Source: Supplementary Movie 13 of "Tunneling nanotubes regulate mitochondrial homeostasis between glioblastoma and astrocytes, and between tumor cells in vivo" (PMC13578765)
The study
The authors use live imaging to study tunneling nanotubes (TNTs), thin membranous connections between cells, and mitochondria in cultured glioblastoma cells, glioblastoma stem cells and astrocytes, and in tongue tumours of living mice.

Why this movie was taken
It is a homotypic experiment, with human U251 glioblastoma cells only, filmed live to look at the state of mitochondria in relation to TNTs. MitoGFP (green) is a genetically encoded mitochondrial label. MitoTracker Red CMXRos (red) is a dye retained by energetically active mitochondria, so it is used as a readout of membrane potential; overlap of green and red should look yellow to orange. The cyan is not explained in the caption; it is probably actin (LifeAct), as in the paper's other movies. A greyish tint in some areas is also unexplained. Single panel. One frame every 2 min; the printed clock, apparently h:min, runs from 00:00 to 00:44 (the caption says 42 min in total). Scale bar 20 µm.

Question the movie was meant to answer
What is the membrane-potential state of mitochondria in TNTs between U251 cells, and how do these mitochondria behave over time?

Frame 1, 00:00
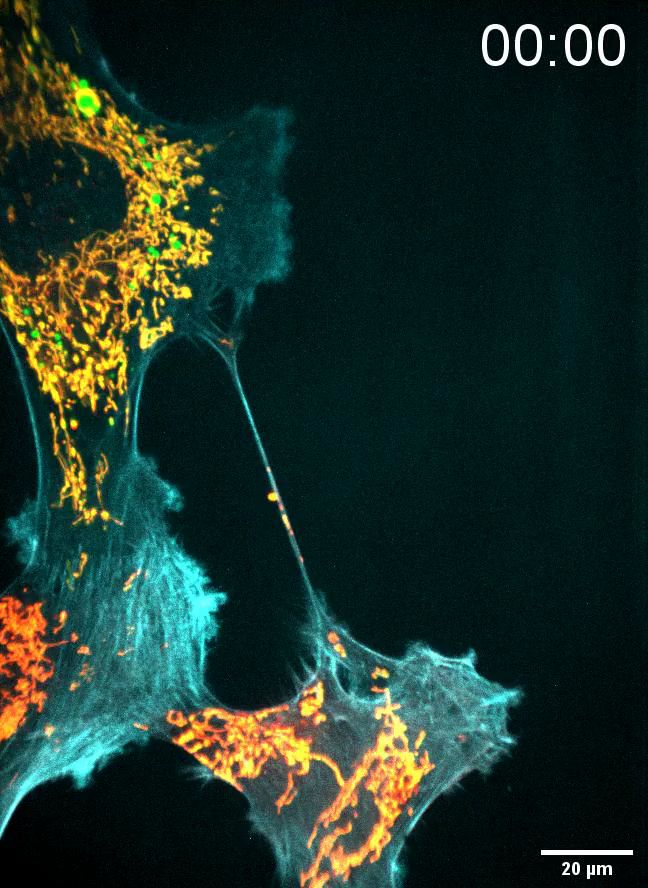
These are human U251 glioblastoma cells, with one cell joined to a neighbour by a thin, straight bridge about 55-60 µm long that looks like a tunneling nanotube (TNT). The presumed LifeAct signal fits an actin core, and the bridge fans into actin-rich roots at both cells. In B-lymphoma cells, mitochondria move through TNTs using both microtubule and actin motors (PMC11011538). A single frame cannot show whether this bridge is open at both ends.

Mitochondria hold a potential across their inner membrane that drives ATP synthesis and draws in MitoTracker CMXRos, while MitoGFP marks them by protein import. The experiment asks whether mitochondria inside the bridge are energised, and whether they move.

At the start, a train of labelled bodies already sits mostly in the lower half of the bridge. The largest, bulging from its side, and a shorter one ahead carry both labels, so they had probably taken up dye while polarised. Tiny bodies at the front and rear hold dye but no detectable MitoGFP, so they may be mitochondria with little reporter or other dye-binding material. Others lie at each root, possible entrants or arrivals. The upper cell has a dense, double-labelled network plus round MitoGFP-only bodies, perhaps depolarised swollen mitochondria or protein aggregates. The lower cells have a higher dye-to-MitoGFP ratio, which may reflect weaker MitoGFP expression rather than higher potential. CMXRos also binds thiols and stays after potential is lost (PMC11083894), so later depolarisation could be under-reported.

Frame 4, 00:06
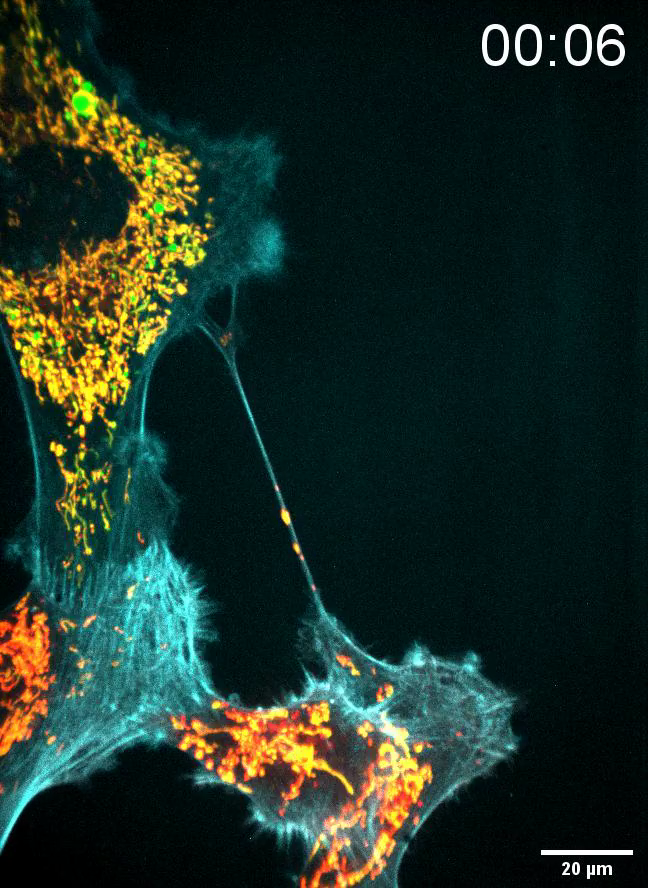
Labelled bodies inside the TNT are moving together toward the lower cell, but slowing as they go. Over 6 min they advance about 4.5-6.5 µm, most of them 2.5-3 µm in the first interval and under 2 µm in the last. The tiny leading one, dye-positive without detectable MitoGFP, now nears the lower root. The tube's ends shift much less, so this is not just the bridge drifting. The average, near 1 µm/min or 15-18 nm/s, is not too slow for motors: mitochondria in TNTs of B-lymphoma cells average about 28 nm/s (PMC11011538), well below axonal speeds, perhaps because the tube confines them (PMC4572865). The shared direction and shared slowing also fit flow of the tube's actin or membrane.

The largest mitochondrion goes from a side bulge to a spindle aligned with the tube, which still swells around it; a second double-labelled one ahead of it also bulges at 00:02, then flattens into line. Both keep both labels, so there is no visible sign of lost potential.

Mitochondria at the upper root stay put, and none visibly enters. The upper cell's lamella pulls back slightly, leaving the root as a clear fork. Mitochondria in both cell bodies look shorter and rounder, perhaps from fission, light stress or a focus shift.

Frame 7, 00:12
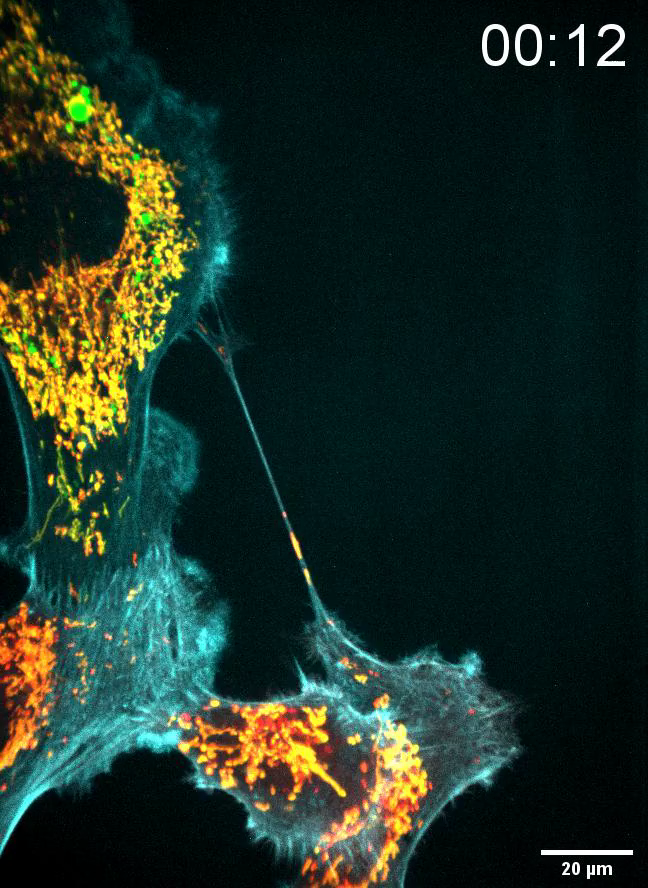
The TNT is delivering its first labelled body to the lower cell. The tiny leading one, which carries dye but no detectable MitoGFP, crosses into the actin-rich root, moving 8-9 µm in 6 min and fastest in the last 2. Those behind it advance about 6-7 µm, close to 1 µm/min, and keep almost the same spacing. They gain speed too, from about 1.5-2 to 2.5 µm per interval, so part of the leader's acceleration is shared along the tube. A shared carrier, such as flow of the tube's actin or membrane, or similar motors in a confined space, would fit. The lower root barely moves and the upper junction shifts by less than about 1 µm, which argues against drift or local pulling of the bridge.

The largest mitochondrion stretches from about 3.5 to 6 µm long and narrows, probably as the tube squeezes it. A small dye-rich body just ahead of the second mitochondrion has become indistinguishable from it, so contact or overlap is likely and fusion unproven. The two larger mitochondria keep both labels, so no loss of potential is visible.

The upper cell's lamella retracts about 10 µm, mostly by 00:10, leaving fine actin fibres, probably retraction fibres. Faint, dye-rich bodies in its fork separate: one reaches the tube mouth, then stalls; none enters the shaft.

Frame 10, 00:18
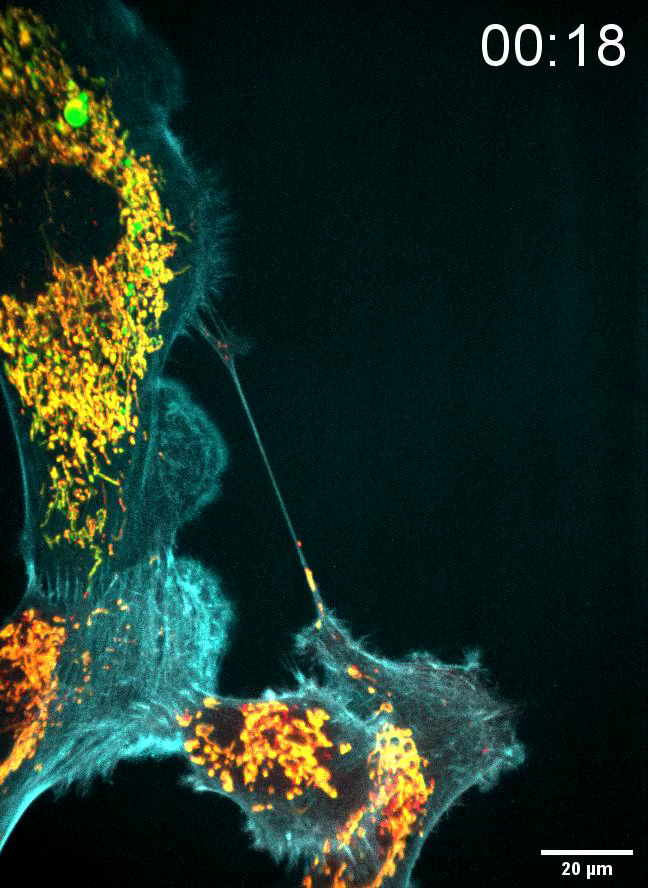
The lower cell is now receiving a second mitochondrion from the TNT, and that mitochondrion stretches or divides as it enters. In the last interval its double-labelled front advances about 4-5 µm into the actin-rich root, while a thinner, more dye-rich rear part remains in the tube's mouth after moving only about 2-3 µm. The root may be where confined passage gives way to wider space or to the cell's own pulling machinery acting on the front end. The two followers cover 7-8 µm, slightly faster than before, without a matching jump at the end. That loosens the near-constant spacing and argues against a rigid link between them.

The upper junction shifts by less than 1 µm, the lower root's edge stays within about 1 µm and the tube stays straight, so pulling at either end explains little. The large mitochondrion keeps both labels, while the small trailing one is dye-rich with no clear MitoGFP. The dye-rich bodies in the upper fork still do not enter.

The tube's presumed actin signal near the upper cell has fallen to little more than half its starting level, although cargo is still inside. The lower cell's lamella dims too, so bleaching may contribute. A rounded lamella has been growing from the upper cell's flank below the fork, into the space beside the tube, probably by actin assembly.

Nearby, the lower cell's branched mitochondria become more compact, and some form rings, perhaps a sign of stress.

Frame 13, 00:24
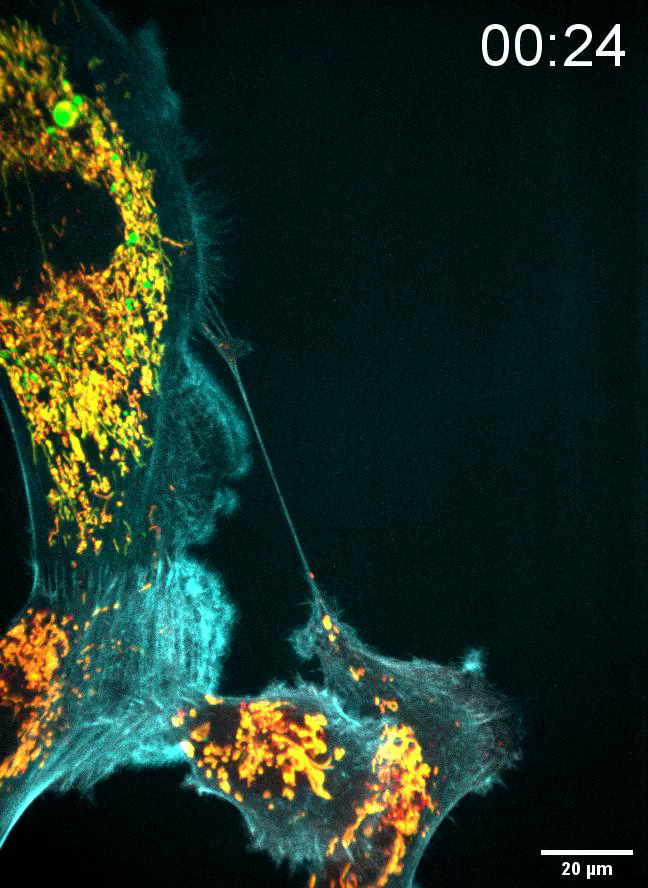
The TNT delivers its largest mitochondrion to the lower cell and now carries mainly the small, dye-rich straggler, just short of the root. The large one moves about 2 µm, then about 4 µm in each of the next two intervals, speeding up as it enters the root. The straggler keeps near 2.5 µm per interval, so this acceleration is local, not shared along the tube. This supports a switch at the root from slow transport in the shaft to faster local transport, perhaps by the lower cell's own motors or actin.

The large mitochondrion shortens from about 5 to 3 µm and rounds up as it leaves the shaft, probably because the tube no longer squeezes it. At 00:22 a tiny dye-rich body sits just behind it, perhaps pinched or left from its rear. The large one keeps both labels, with no visible sign of lost potential. Ahead of it, the second mitochondrion now lies in the root as several pieces, some double-labelled and some dye-rich. The root's actin fringe reaches about 3 µm further up the tube, so the lower cell may be extending around the arriving cargo.

The upper fork still sends nothing into the shaft, although the lamella from the upper cell's flank spreads toward the tube.

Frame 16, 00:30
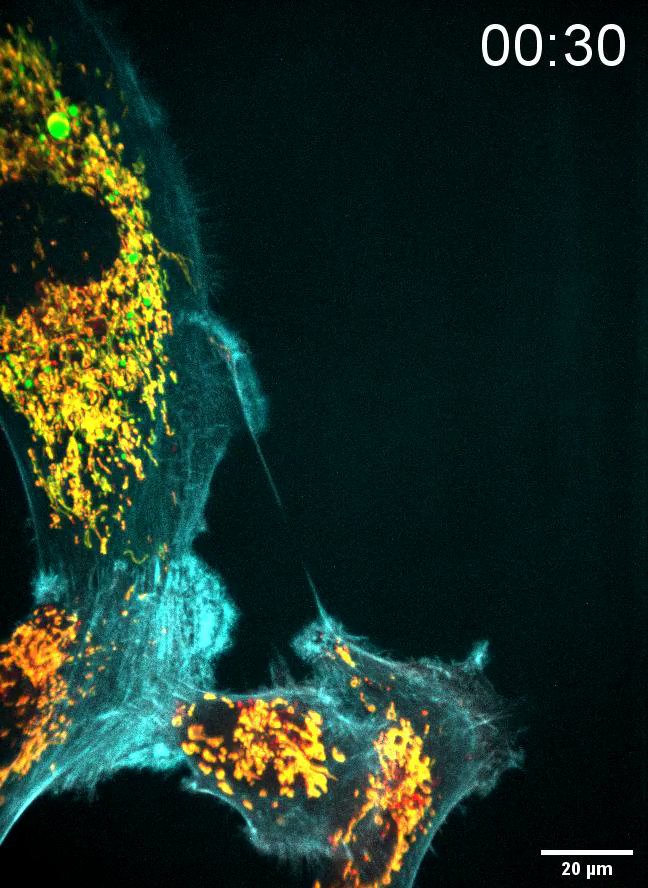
The TNT has emptied into the lower cell, and its actin line becomes almost undetectable along part of its length. The dye-rich straggler creeps a little under 2 µm, then covers about 5 µm into the root by 00:28. Like the largest mitochondrion it speeds up there, and this one had no close follower, which again favours local transport by the lower cell. The root's actin fringe then draws back 2-4 µm by 00:30, so membrane and actin around the tube's mouth may be pulled in with the cargo. The large mitochondria move on through the root, still carrying both labels, so no loss of potential is visible.

The upper cell's lamella meets the tube from about 00:26 and by 00:30 spreads over and past its upper end, while its lower edge smooths and retracts. The dye-rich bodies in the fork now lie at this lamella, but none enters the shaft.

At 00:30 the tube's actin signal drops steeply over about 14 µm, leaving only a trace in line with the two brighter stretches. Both stay straight and aligned, without the recoil or curling a taut tube often shows on breaking. The lamella may have lifted the middle out of focus, or the tube is thinning; the trace argues against a clean break.

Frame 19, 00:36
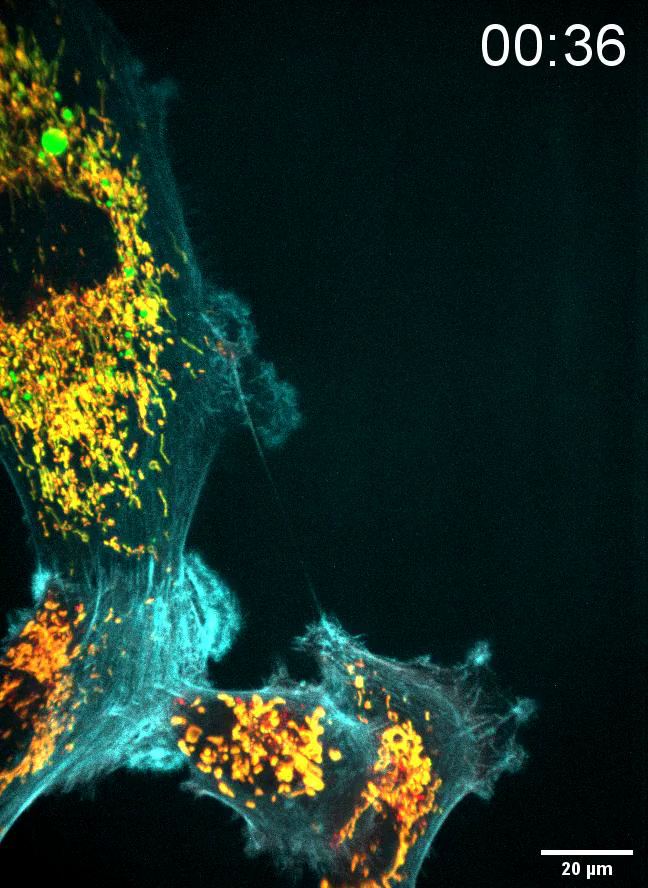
The TNT is still intact: a faint, straight actin line joins both cells at 00:32 and again at 00:36, although the middle fades at 00:34. The empty tube is now thin and dim enough to slip out of detection, probably through small focus changes, a thinner actin core or both.

The lower cell draws its newly received mitochondria deeper. The large one appears to go about 6-7 µm past the root in 6 min, becoming more compact, and small bodies now line the path to the resident network. Both labels persist, so visible loss of potential is absent, but fusion with that network cannot be resolved.

The upper cell's lamella spreads another 7 µm or so into two ruffled lobes around the tube's upper end, probably by actin assembly. Several of its double-labelled mitochondria now lie closer to the fork. Neither they nor the stalled dye-rich bodies enter the shaft.

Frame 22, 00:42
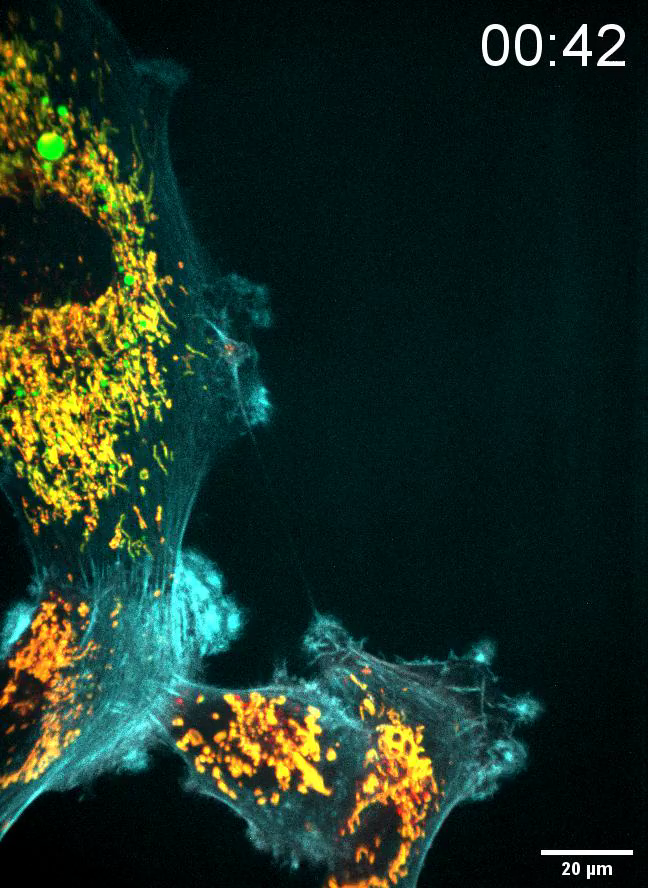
The empty TNT still links the two cells, and no new cargo has entered it. Its faint middle is lost at 00:38 and 00:40, but a straight, barely visible line spans most of the gap again at 00:42, so the fading is again a detection limit rather than a break. No labelled mitochondrion is visible in the shaft.

The lower cell keeps the mitochondria it received, which now lie in a short chain leading to its resident network, probably drawn in by local transport. They are hard to tell from residents, so fusion remains unresolved. They keep both labels; with CMXRos's thiol binding, this fits retained potential but cannot prove it.

The upper cell's two ruffled lobes now behave differently. The upper one still pushes out 3-4 µm. The lower one peaks at 00:38, then pulls back 6-7 µm and condenses into a compact, actin-rich ruffle, exposing the tube's root as a distinct fork. The dye-rich bodies stay there, and double-labelled mitochondria wait a few µm behind. The lower lobe's spread was therefore a transient ruffling event that brought no mitochondria into the tube.

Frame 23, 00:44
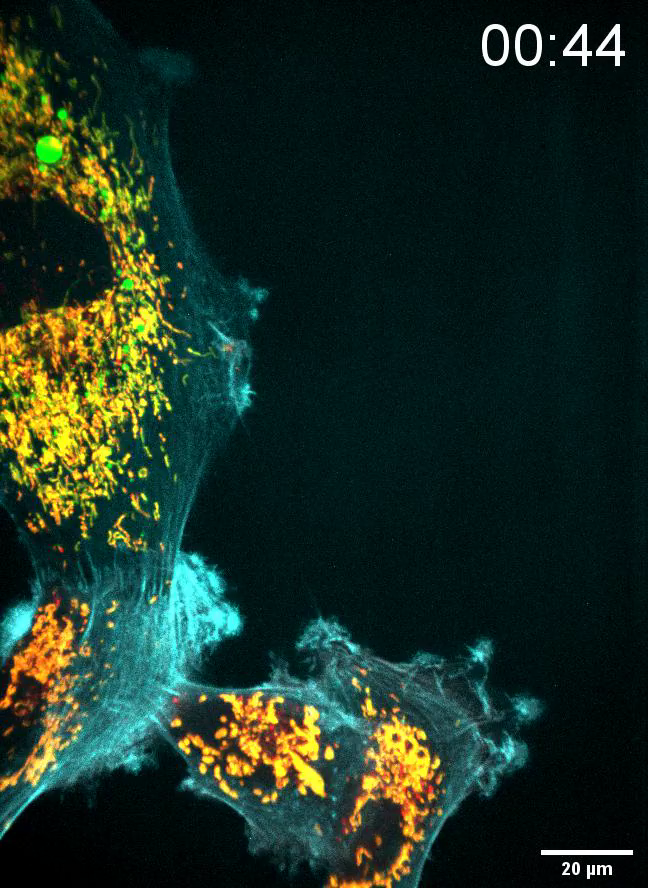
The TNT stays empty, and whether it is still whole is again unclear. Its middle drops below detection at 00:44, but short stretches at both ends stay aligned without curling. The same fading has reversed several times, so I would not call this a break.

The upper cell's ruffle keeps collapsing: both lobes shrink, the lower one by another 3-5 µm, probably as actin disassembles and the membrane is drawn back. A thin, double-labelled mitochondrion there now reaches closer to the fork, but neither it nor the stalled dye-rich bodies enters the shaft.

Over the whole movie, the bridge delivered at least five labelled bodies one way into the lower cell, near 1 µm/min in the shaft. The largest and the last clearly went faster at the root; for the first the gain was partly shared by those behind it, and the second entered in pieces. The two larger ones kept both labels, consistent with mitochondria polarised when they took up dye and no obvious loss since. The small dye-only bodies are harder to judge. Without a depolarisation control, sustained potential remains an inference, as does fusion with the recipient's network.

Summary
A thin, straight bridge, probably a tunneling nanotube (TNT) with an actin core, joins two U251 cells and carries mitochondria one way, into the lower cell. At least five labelled bodies already sit in it at 00:00-00:02, so their cell of origin was not filmed: two double-labelled mitochondria and three tiny dye-positive bodies without detectable MitoGFP. Between 00:00 and 00:18 they advance together at about 1 µm/min, slowing by 00:06 and recovering by 00:12, while the tube's ends shift much less, which suggests shared transport or flow. A tiny leader enters the lower cell's actin-rich root by 00:12, the second mitochondrion from 00:18, partly in pieces, the largest by 00:24 and a dye-rich straggler by 00:28. The largest, stretched inside the tube, rounds up on leaving, then moves deeper toward the resident network by 00:36; fusion is unresolved. Nothing is seen entering from the upper cell, even as its lamella spreads around the tube's upper end (00:26-00:38) and then retracts. The emptied tube fades but repeatedly reappears up to 00:42. At 00:44 no continuous tube is visible, and a break cannot be excluded.

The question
The movie answers this partly. Behaviour is clear: mitochondria in the TNT move one way and reach the lower cell (00:00-00:28). Potential is less certain. The two larger ones hold both MitoGFP and MitoTracker in the shaft (00:02, 00:12) and at the root (00:24), so they probably took up dye while polarised, with no obvious loss during transit. Their dye signal is near the display ceiling, so a partial loss could be hidden. Round MitoGFP-only bodies in the upper cell show that dye-negative signal would be detectable, yet none appears in the tube. The tiny bodies are dye-rich without clear MitoGFP, so their identity and state are unclear. CMXRos stays bound after depolarisation (PMC11083894), no depolarising control is shown, and this is one bridge.

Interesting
First, the largest mitochondrion (00:20-00:24) and the straggler (00:26-00:28) go from about 2-2.5 to 4-5 µm per 2 min at the recipient root, while in the largest one's case the follower keeps its pace. The recipient may pull cargo with its own motors or actin once confinement ends. I am fairly sure of the pattern in these two, less so in the first arrival, whose followers also sped up. Filming every few seconds with a microtubule label, then inhibiting myosin or dynein, would test it.

Second, the tube's presumed actin signal dims steadily from the start, to little more than half near the upper cell by 00:18 with cargo still inside, then drops sharply in the middle between 00:28 and 00:30, just after the last cargo leaves. The core may thin once empty, but the early dimming is not caused by emptying. The lower cell's lamella also dims while other cell edges stay bright, so bleaching and focus drift are real alternatives. Membrane dye, z-stacks and comparison with loaded tubes would separate these.

Third, the lower cells' mitochondria change from branched tubules (00:00) to compact fragments and rings (00:36, 00:44), and their MitoGFP brightens by roughly a third or more while dye, partly saturated, changes little. Compaction could explain both. This could mean oxidative or light stress; CMXRos itself is a photosensitiser that can collapse potential under strong laser light (PMC6009383). The shape change is clear, its cause unknown. Less illumination, a ROS sensor and TMRM in dye-free controls would test it.

